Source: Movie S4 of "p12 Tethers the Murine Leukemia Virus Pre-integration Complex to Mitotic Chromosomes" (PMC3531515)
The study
The authors label incoming MLV pre-integration complexes (PICs) with GFP fused to the viral protein p12, film them in live cells, and ask how they behave relative to chromosomes and the nuclear envelope, and what p12 does.

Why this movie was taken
It compares PICs in mitosis and at exit from mitosis. Cells are U/R (human osteosarcoma U2OS with the MLV receptor). Green: GFP-p12 puncta (PICs). Red: RFP-histone H2A (chromosomes; A-D, G) or RFP-lamin A (nuclear envelope; E, F). Seven clips run one after another; a title card opens the file. A, B: 2ME2-arrested mitotic cells before and after Reversine, which overrides the arrest. C, D and E, F: unsynchronized cells in mitosis, then after natural exit. G: exit only, with D184A virus (inactive integrase); the others carry wild-type virus. Spinning disk confocal; 1.8 (A, B), 0.9 (C, D) and 1.1 (E-G) frames per second. In the last frame, clock 00:23 (presumably min:s), scale bar 10 µm. Fading is bleaching.

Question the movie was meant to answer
Where are the PICs, and how do they move, in mitosis and after exit, and does integrase activity matter?

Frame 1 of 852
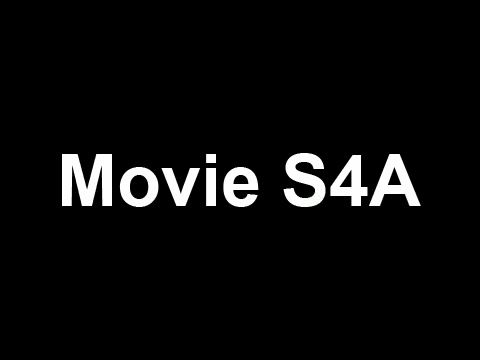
Murine leukemia virus carries its reverse-transcribed DNA through the cytoplasm in a pre-integration complex, a large assembly that includes integrase, capsid and p12. In other work this complex has proved too large to pass through nuclear pores, so MLV infects dividing cells and depends on mitosis, when the nuclear envelope breaks down and the chromosomes are exposed. Getting past the envelope is not enough: the complex must also end up inside the nucleus as the envelope re-forms around the chromosomes. p12 mutants fail after DNA synthesis, which makes p12 a candidate tether to chromatin.

Here GFP-p12 marks the complexes, while histone H2A or lamin A marks chromosomes or envelope. If complexes are tethered in mitosis, they should sit on the chromosomes and move only as these do; if they are free, they should wander through the cytoplasm. Clips after exit ask whether that attachment persists, and the D184A virus asks whether it needs integrase catalysis.

No cell is visible yet; the card announces clip A, cells held in mitosis by 2ME2. This drug disrupts microtubules and so keeps the spindle checkpoint active, which should leave chromosomes condensed, without an envelope or a working spindle to separate them.

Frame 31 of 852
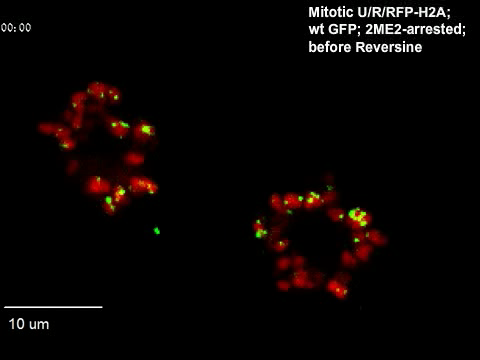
In both arrested cells the viral complexes are on the chromosomes: nearly every GFP-p12 spot overlaps or touches an H2A-marked chromosome, while almost none lie in the surrounding cytoplasm. One bright spot a few micrometres outside the left cell's chromosomes is a clear exception, perhaps a complex that has not bound chromatin or a particle outside the cell, since the cell edge is unmarked. Chromosomes fill only a small part of a rounded mitotic cell, so freely diffusing complexes should be mostly off them; this pattern favours attachment. A single time point cannot show whether they move together.

The chromosomes are compact, separate bodies in an open ring, as expected for cells stalled in a prometaphase-like state; without working microtubules they probably cannot gather into a metaphase plate. Loading is uneven, with some chromosomes carrying clusters and others none in this optical section. That could reflect where complexes arrived, or preferred sites, and one frame cannot separate these.

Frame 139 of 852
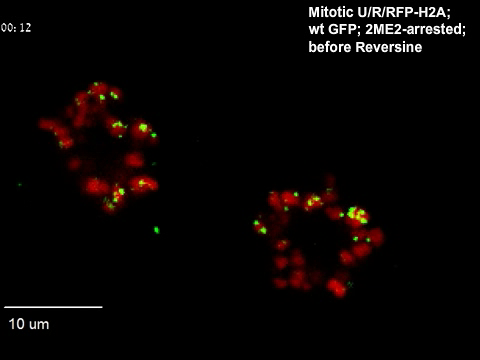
Viral complexes stay with their individual chromosomes for the whole 12 seconds, which adds shared motion to the overlap seen before. The chromosomes only jostle and turn slightly, and most GFP-p12 clusters keep their places on them. At the edge of the right cell facing its neighbour, the spots on one small chromosome shift and tilt along with it. Loose particles could drift apart on this timescale, so a physical link to chromatin is the simplest reading. Some spots brighten or dim, probably as they pass through the thin optical section.

One complex behaves differently: beside the left cell's chromosomes, a spot brightens at about 5–6 s and wanders over roughly a micrometre, reaching the edge of the nearest chromosome at about 10 s and pulling back. From 11 s it flickers, dimming, returning and dimming again by 12 s. It is probably unattached or only loosely held, moving in and out of the focal plane beside the chromosomes. The isolated spot farther out has barely moved, making a freely diffusing complex unlikely; it may be stuck to the coverslip or held at the cell surface.

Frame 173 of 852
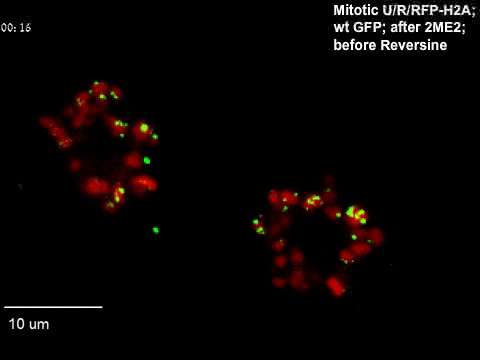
The arrested cells stay in the same state, and most complexes keep their places on chromosomes through 16 s. The densely loaded chromosome in the right cell holds its cluster while the chromosomes barely shift, so attachment outlasts the small jostling. On one chromosome at the lower edge of the left cell the GFP-p12 spots largely disappear, while spots appear at the edge of a previously bare one in the right cell. Slight tilting through the optical section probably explains both, since no complex is seen travelling between chromosomes.

The stray complex beside the left cell's chromosomes is bright at 14 s, lost within a second, then bright again at 16 s, now closer to the neighbouring chromosome. If it is the same particle, it keeps leaving and re-entering the focal plane close to where it was, so it is mobile but lingers nearby, perhaps loosely held or not yet bound. Capture is not shown.

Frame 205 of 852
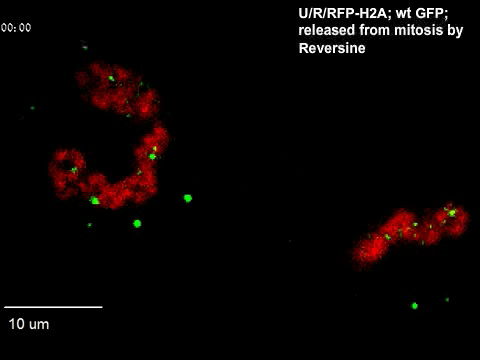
Reversine has let these cells leave mitosis without a normal chromosome separation. In other work it inhibits Mps1, a kinase the spindle checkpoint needs, so cells exit even with damaged microtubules. The compact, separate chromosomes of clip A are replaced by broader, grainier H2A masses, joined into a lobed arc in the left cell and a bent band in the right. Decondensing chromosomes probably merged where they lay; envelope re-formation is likely but unmarked here.

Many GFP-p12 complexes still lie on or at the edge of this chromatin, notably along the right cell's band, so exit has not cleared them all. The dense clusters seen on some arrested chromosomes are scarcer, and several bright spots sit a few micrometres outside. That could mean some complexes detached, but these are probably different cells, with unknown starting loads and unmarked cell edges. This is the clip's first time point, so whether the remaining complexes are still tethered depends on their movement.

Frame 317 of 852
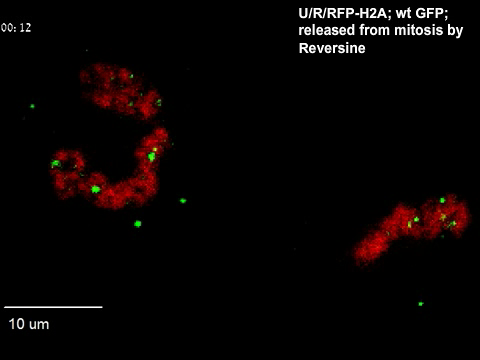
After exit from mitosis, many viral complexes seem no longer fixed to one place on chromatin. The H2A masses keep almost the same shape for 12 seconds, yet several GFP-p12 spots change position against them. In the left cell, a spot at the lower edge of the arc comes to lie about a micrometre inward, and spots in its upper lobe rearrange within seconds. The right cell's outer lobe also rearranges. In the arrested cells, clusters mostly kept their places, so the tether has probably loosened, perhaps allowing release and rebinding. Focal-plane crossings could mimic some jumps, and similar spots cannot be followed with certainty.

Loosening is not uniform: a bright spot on the left cell's right arm and a row near the right cell's notch largely persist. The moving spots mostly remain on or beside chromatin, so weak binding or an unmarked envelope may confine them. Of the bright outer spots, one hardly moves and the others creep about 0.6–0.8 µm, too little and too slowly to be good evidence for complexes freely released from chromatin.

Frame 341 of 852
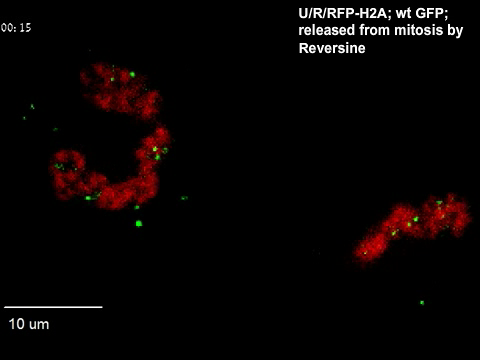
Viral complexes keep shifting over chromatin that itself holds its shape, and their movement looks like local wandering rather than transport in one direction. Along the left cell's lower arc, the bright GFP-p12 spot that had moved inward gives way within a second to weaker spots nearer the edge, and by 15 s a spot lies at the lower margin again, about a micrometre away. If it is the same complex, it has reversed course, as expected for a loosely held or confined particle. Crossing of the focal plane remains an alternative.

Mobility is still mixed. One spot on the left cell's right arm and the pair near the right cell's notch keep their places, while the arm's brightest neighbour dims and rearranges. Farther along the arc, a spot seen on and off at the lower margin since about 11 s brightens at 14 s and lies just outside the H2A edge by 15 s. It may have slipped off the chromatin, but it fades between appearances, so this could also be a different complex. The brightest outer spot hardly moves, so it still gives no evidence of free diffusion.

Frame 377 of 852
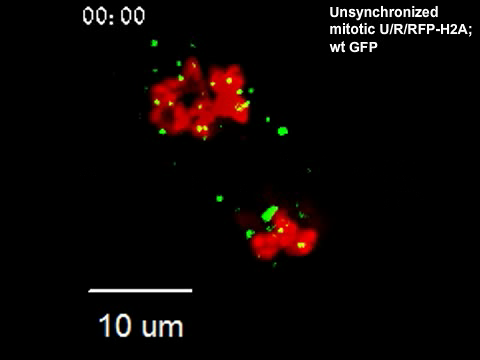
Viral complexes also associate with chromosomes in mitosis that no drug has arrested, so the pattern in clip A is unlikely to be just a product of 2ME2. These are new cells at their first time point: H2A chromatin is condensed and smooth-edged again, and about a dozen GFP-p12 spots overlap or touch the larger, lobed mass. The smaller mass carries a few. The two masses could be separating sister sets or two mitotic cells; their unequal size and unmarked cell edges leave this open.

Association is less complete than in the arrested cells, with several spots one to a few micrometres outside chromatin. A long arrest probably gives complexes more time to find chromosomes, whereas here some may still be in transit. The large, elongated body beside the smaller mass is probably a cluster, perhaps virus in an endosome, rather than a single complex. Whether the overlapping spots are tethered awaits their movement.

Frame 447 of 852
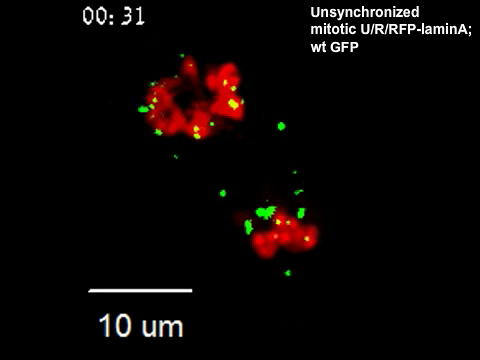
Viral complexes stay bound to chromosomes in unarrested mitosis while many of those outside keep moving, supporting tethering without 2ME2. Through 31 s, GFP-p12 groups at the lower edge and right side of the larger chromatin mass, and a spot near the smaller mass's outer end, keep their places. Over any 6 s, about 70% of spots on chromatin are found again at the same place, against about half of those outside. The right-hand group looks more compact, and spots along the opposite edge rearrange, so not all are rigidly held.

Beside the smaller mass, the elongated body breaks into separate spots by 9–15 s, then forms an elongated group again by 20 s, and further groups brighten near the mass by 31 s. It therefore looks like several loosely gathered particles rather than the single endosome-like cluster I favoured; turning through the focal plane could contribute. The brightest outer spot drifts less than a micrometre, so being off chromatin does not always mean diffusing freely.

The two masses hold their shapes and their spacing of about 15 µm, which argues against sister sets in active anaphase. The caption now says lamin A, but these are still the same H2A-marked chromosomes.

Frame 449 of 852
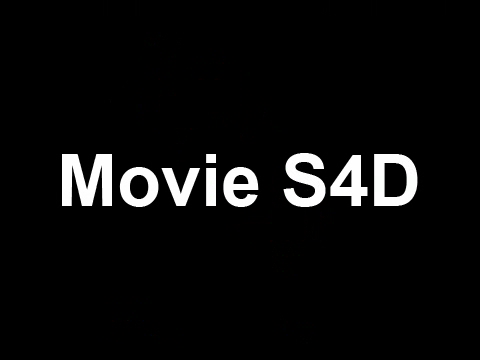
No cell is visible here: the unarrested mitotic clip has ended, with its last view still showing GFP-p12 complexes on the condensed chromosomes, and the card announces clip D, unsynchronized cells after natural exit.

Clip D should test whether the looser hold seen after Reversine belongs to mitotic exit itself. Reversine forced exit without normal chromosome separation, so drug effects or abnormal nuclei could have caused that mobility. In a normal exit, Cdk1 activity falls, mitotic phosphorylations are removed, chromatin decondenses and the envelope re-forms; any of these might weaken a p12-dependent tether, though this movie has not shown which. If exit is the cause, complexes should again shift against nearly still H2A chromatin. If they stay fixed, Reversine or the preceding arrest becomes the likelier explanation.

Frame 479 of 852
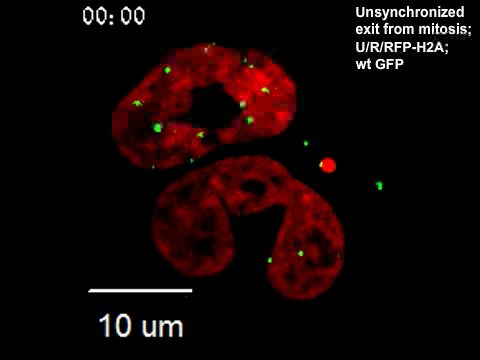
These cells have left mitosis without drugs. H2A chromatin is spread and grainy, with dark gaps that are probably nucleoli, in two nuclei lying close together. Their ring and horseshoe shapes suggest recently divided sisters, since telophase chromosomes often curve around the spindle pole, but the division itself is not shown. A compact H2A body about 1.5 µm across beside them is probably a micronucleus from a stray chromosome or a chromatin fragment; a GFP-p12 spot touches its edge.

Most viral complexes overlap or border chromatin here too, so natural exit does not clear them from it. About ten lie over or along the ring-shaped nucleus but only two or three on the horseshoe. If these are sisters, complexes bound to chromosomes may have been shared unequally, though one optical section could miss many. Two spots lie clearly outside. Overlap alone cannot distinguish tethered complexes from ones confined by an unmarked envelope; their movement must decide.

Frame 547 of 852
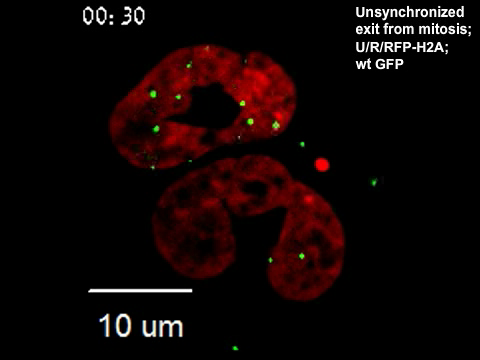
Exit without drugs gives the same loosened hold, so Reversine is unlikely to be its cause. While the ring-shaped nucleus keeps its outline for 30 seconds, GFP-p12 spots in its left limb rearrange repeatedly, in and around an H2A-poor area. On the opposite side, spots turn up at places one to several micrometres apart, though I cannot follow any one with certainty. Most stay within the chromatin outline and none clearly enters the ring's central hole. Weak rebinding to chromatin, or a re-formed envelope, could explain this confinement.

Not every complex is free: a bright spot in the left limb, two near the ring's inner rim and two on the horseshoe hold position. They may remain tethered, or be held at the envelope.

The spot touching the micronucleus fades by 11–15 s but returns faintly at the same edge at 25 and 28 s, so turning through the focal plane is likelier than release. The micronucleus and the two outer spots creep about half a micrometre the same way, probably carried by the surrounding cytoplasm rather than diffusing.

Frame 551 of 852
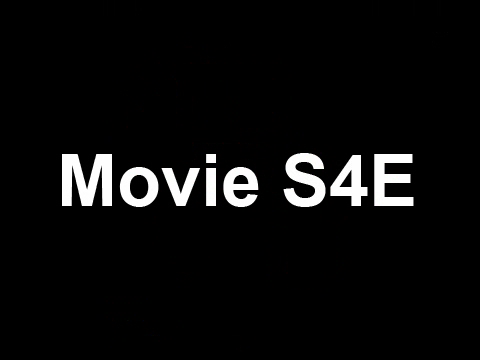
No new biology occurs here: clip D ends by returning to its 00:00 view, so the GFP-p12 spot back at the micronucleus is not a rebinding event. Setting that view against 30 s supports the mixed mobility noted before. The bright spot in the ring's left limb, two near its inner rim and two on the horseshoe keep their places, while others over the ring-shaped nucleus differ.

Clip E moves to unsynchronized mitotic cells with lamin A marked. H2A could not show whether an envelope confines the complexes. In other work, Cdk1 phosphorylation disassembles the lamina, so lamin A should be spread through the mitotic cell, with no rim. Complexes that still stay grouped and still would then need another anchor, presumably chromosomes, which will be unlabelled and perhaps visible only as lamin-poor areas. Clip F can then test whether complexes that move after exit remain inside a re-formed envelope.

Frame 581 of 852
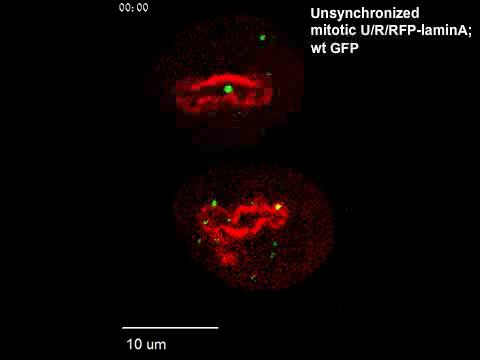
These cells are probably sisters in late mitosis, already rebuilding the lamina. In two adjacent rounded cells, lamin A is still spread faintly through the cytoplasm, but it has also gathered into a bright outline around a flattened, lamin-poor body about 10 µm long, presumably the unlabelled chromosomes. The two bodies lie roughly parallel, about 13 µm apart, as in telophase, although the division itself is not shown. My expectation of no lamin rim was therefore wrong for this stage: falling Cdk1 activity has probably already let lamins reassemble.

This is when a viral complex is either enclosed or left outside. In the upper cell, a bright GFP-p12 spot lies between the two lamin bands, so it may already be enclosed with chromatin. In the lower cell, several spots lie on or against the lamin outline, while others remain in the cytoplasm. One section cannot show whether the envelope is sealed, and blockiness could hide weak spots in the upper cell.

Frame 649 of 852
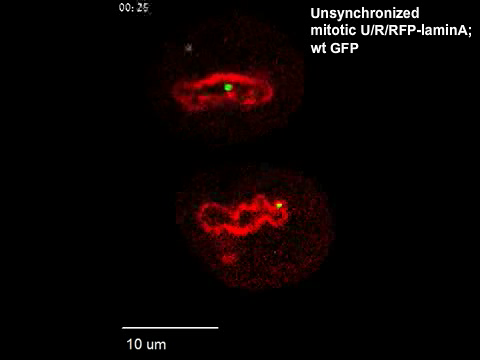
Viral complexes already at the re-forming nucleus stay put in late mitosis, so an early lamin rim is not by itself enough to loosen their hold. For 25 seconds the GFP-p12 spot between the upper cell's lamin A bands moves no more than about 0.3 µm, and the same holds for the one on the lamin outline at one end of the lower nucleus. Tethering to the enclosed chromosomes is the simplest explanation, though the second spot could be held at the envelope.

Upper-cell cytoplasmic complexes behave differently: one shifts by about a micrometre and is lost after 13 s, while another is bright only from about 9 to 11 s and moves about 0.8 µm toward the nucleus in a second. The lower cell's weaker spots, including several on or near its outline, vanish within about 10 s. The two fixed spots keep some 90% of their brightness, so bleaching alone is unlikely; the weaker ones probably left the optical section, and whether any were released is not visible.

Both lamin outlines keep their shape. The lower one stands out better as the surrounding signal fades by about a sixth, but bleaching prevents reading this as further lamina assembly.

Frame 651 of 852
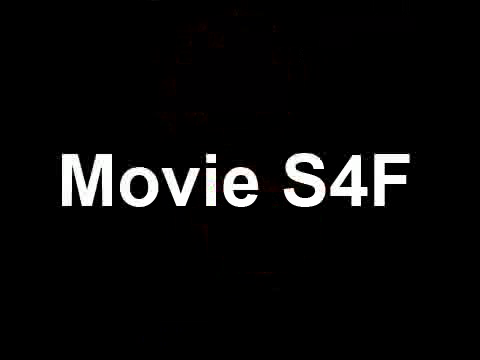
No cell is visible here: clip E has ended with one GFP-p12 complex still between the upper cell's lamin A bands and another still on the lower nucleus's outline. The evidence that the tether outlasts early lamina assembly therefore rests on just two complexes, with the chromosomes unlabelled.

Clip F turns to cells after natural exit, where lamin A should form a closed rim around each nucleus. It can separate two explanations left open by clips B and D for why loosened complexes stay near chromatin. If the envelope confines them, complexes should wander inside the rim and turn back at it, since in other work they are too large for nuclear pores. If weak chromatin binding holds them, they should make only short local shifts, even far from the rim. Complexes outside the rim would be ones that missed enclosure. If those inside stay fixed instead, the mobility seen with H2A would need another explanation.

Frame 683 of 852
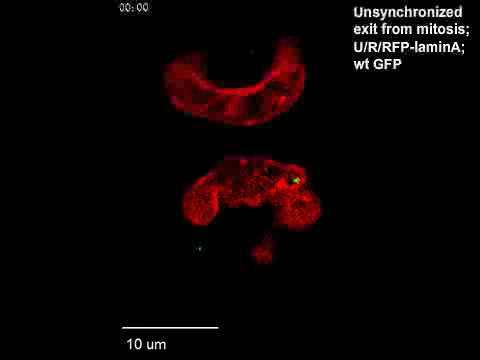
These two cells are further out of mitosis than those in clip E: lamin A has left the cytoplasm and now marks whole nuclei, with a brighter edge and plenty inside. In other work, much lamin A stays nucleoplasmic in early G1 before joining the lamina. The nuclei are probably recently divided sisters, since they lie about 3–4 µm apart and their hollow sides face away from each other, as when chromosomes curve around opposite spindle poles. A small lamin-positive body in the lower nucleus's hollow may be a micronucleus, or a lobe joined out of plane.

One bright GFP-p12 complex lies within the lower nucleus's outline, about a micrometre from its edge, in a small lamin-poor pocket. It is probably enclosed, but a cytoplasmic fold between lobes could look the same. A weaker spot lies about 2–3 µm outside, apparently having missed enclosure. With so few complexes, the confinement test rests mainly on whether the bright one wanders.

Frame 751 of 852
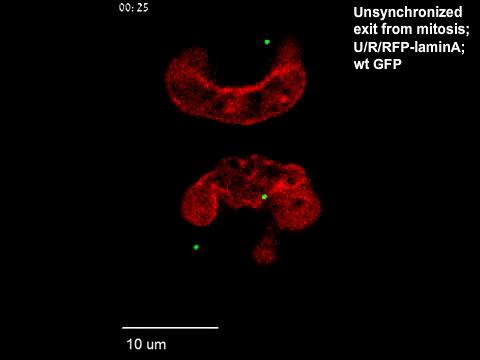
Viral complexes shift inside or along a rebuilt nucleus after natural exit, unlike the two that stayed put with the early lamina in clip E. In the lower nucleus the bright GFP-p12 complex leaves its lamin-poor pocket and travels about 1.5 µm to the lamin A rim facing the sister nucleus by 12 s. There it hardly moves until 17 s, perhaps caught at the envelope, and is out of view by 19 s, probably out of focus. The nucleus keeps its outline, so the complex is not simply being carried with it.

A second complex, seen from 1 s at the edge of the nuclear hollow, wanders about a micrometre in and back, though it could lie in a cytoplasmic cleft. On the other side of the same nucleus, a spot shows in one limb at about 14–16 s, and one about 2 µm away at the outline from 17 to 24 s; they may be one complex or two. None is seen escaping outward, which fits confinement by the envelope, but weak chromatin binding remains possible.

The outer spot below the nucleus stays within half a micrometre. A faint lamin A stalk now links the small body to the lower nucleus, favouring a lobe over a micronucleus.

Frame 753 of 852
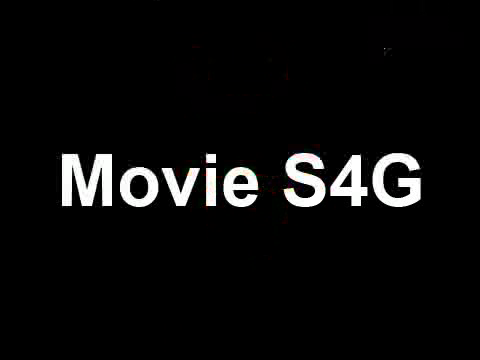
No cell is visible here: clip F has ended with one GFP-p12 complex at the edge of the lower nucleus's hollow and two others outside the lamin A outlines, one of them in the upper nucleus's hollow. The wandering of two complexes, plus briefer views of one or two more, with none seen to escape, fits envelope confinement but does not prove it.

Clip G asks whether the behaviour after exit depends on integrase activity. D184A removes an aspartate from the catalytic site, so in other work viral DNA is made but not joined to the host's. If integration releases complexes from chromatin, D184A complexes should stay fixed after exit. If, instead, the persistently still ones are held by integrase joining DNA, fewer should hold position. Mixed mobility like that in clip D would argue that catalysis is needed for neither. The mutant integrase protein probably remains in the complex, so a binding role would go untested, as would D184A tethering during mitosis.

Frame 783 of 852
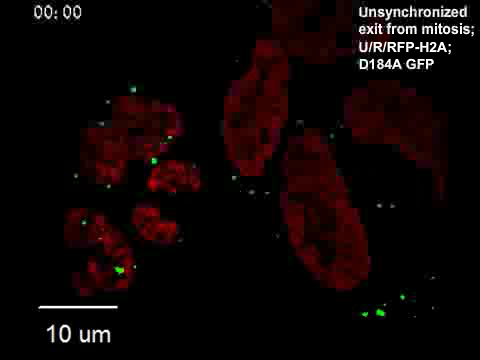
Complexes with catalytically inactive integrase are found within a post-mitotic nucleus, so viral DNA joining is probably not needed for them to get in. In the lower curved nucleus, one GFP-p12 spot overlaps an H2A-marked lobe, and a larger, bright one lies against the inner side of a limb, though that hollow could be cytoplasm. The curved nucleus, the broader lobed one above it and the two small, brighter H2A bodies facing each other between them form a group. The small bodies may be sister nuclei, or separate parts of two larger sisters; the division is not shown.

The smooth, oval nuclei nearby look like established interphase nuclei. They contain no clear complexes in this section, although spots lie around them. That contrast fits entry through mitosis, but one section and uneven virus delivery could also produce it. With so few enclosed complexes, whether D184A virus shows the mixed mobility of clip D now depends on their movement.

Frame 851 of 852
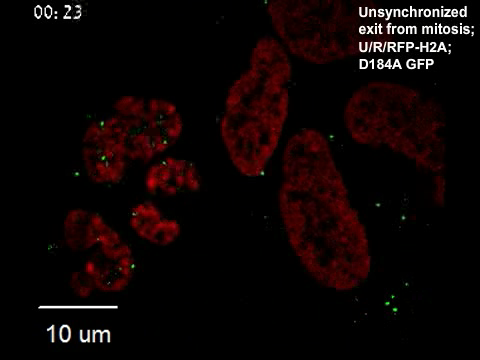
Complexes with inactive integrase also move after exit, so joining viral DNA to the host is probably not what loosens the mitotic tether. Over 23 seconds the H2A-marked nuclei keep their shapes, while GFP-p12 spots change position within them. In the lower curved nucleus, the bright group beside the limb persists to 7 s, gives way to separate spots by 11 s, brightens again briefly at 21 s, and leaves only weak ones by 23 s, while a spot at its outer edge hardly moves. In the upper lobed nucleus, spots rearrange across the lobes, while one at its outer edge largely holds its place. About half the spots on these nuclei are found again in place after 6 s, close to the mixed mobility of clip D. Spots seen at the two small bodies at 20 s are weaker or displaced by 23 s, so focus may contribute.

More complexes lie over these nuclei than I counted at the coarse first frame. The interphase nuclei still show none clearly inside, which fits entry through mitosis. Catalysis thus seems unnecessary for entry or release, with p12-dependent chromatin binding probably lost at exit; D184A tethering during mitosis remains untested here.

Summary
Murine leukemia virus complexes ride on mitotic chromosomes, then loosen after exit, probably enclosed with chromatin as the envelope re-forms. In 2ME2-arrested cells (clip A, 0–16 s), nearly all GFP-p12 complexes lay on H2A-marked chromosomes and most kept their places; some shifted with a small chromosome. In unarrested mitosis (C, 0–31 s), many also held position, though more lay outside chromatin. After Reversine (B, 0–15 s) or natural exit (D, 0–30 s), several complexes wandered against nearly still chromatin, while others stayed put. Over 6 s, about three quarters of on-chromatin spots were found again in place in A and C, against a third to a half in B, D and G. In late mitosis (E, 0–25 s), one complex between lamin A bands and another on a lamin outline barely moved, so early lamina assembly alone did not free them. In rebuilt nuclei (F), one complex travelled about 1.5 µm to the rim by 12 s. D184A complexes also rearranged after exit (G, 0–23 s). Loss of mitotic p12 phosphorylation or chromatin decondensation may weaken the tether, as other work proposes [PMC6021111], but this movie tests neither p12 mutants nor phosphorylation.

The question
The movie answers the question partly. Location and low mobility in mitosis are clearest in the arrested cells (frames 31–173), with support from unarrested cells (377–447). Looser, mixed movement after exit appears with Reversine (205–341) and without it (479–547). The lamin clips (581–649, 683–751) fit retention inside the new envelope, but rest on two complexes in E and two to four in F. D184A complexes lie over post-mitotic nuclei and move (783–851), so integrase catalysis appears unnecessary for nuclear entry or post-exit mobility. Its role in mitotic tethering was not tested here, but in Movie S2 of the same study D184A complexes sit on mitotic chromosomes and keep their places, whereas complexes with the p12 mutants PM14 or S(61,65)A in Movie S5 do not. No cell is followed through exit, and focal-plane crossings prevent secure tracking, so release itself is inferred.

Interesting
1. Some complexes stayed fixed after exit (B, D). They may still be tethered to chromatin, or be caught at the envelope, as one complex that stopped at the lamin rim in F hints. I am fairly sure of the mixed mobility, unsure of the cause. Fast three-dimensional tracking with chromatin and lamin both marked, comparing wild-type and D184A virus, would help.

2. Complexes remained still beside an early lamin rim (E), yet moved in more mature nuclei (F). Release may follow lamina assembly, perhaps awaiting further dephosphorylation of p12 or chromatin changes. Confidence is low, given few complexes and different cells. Following single cells from anaphase into G1, with phosphatase inhibition, would test it; acidic substitutions at serine 61 would not, because they reduce chromatin binding themselves [PMC6021111].

3. Complexes were unevenly distributed: clustered on some arrested chromosomes (A), and about ten over one nucleus but two or three on its probable sister (D). This could mean preferred chromosomal sites, or chance arrival and unequal inheritance. The unevenness is clear in these sections, its meaning uncertain. Full-volume counts with chromosome-specific labels, compared with random placement, and tracking through division would distinguish these.

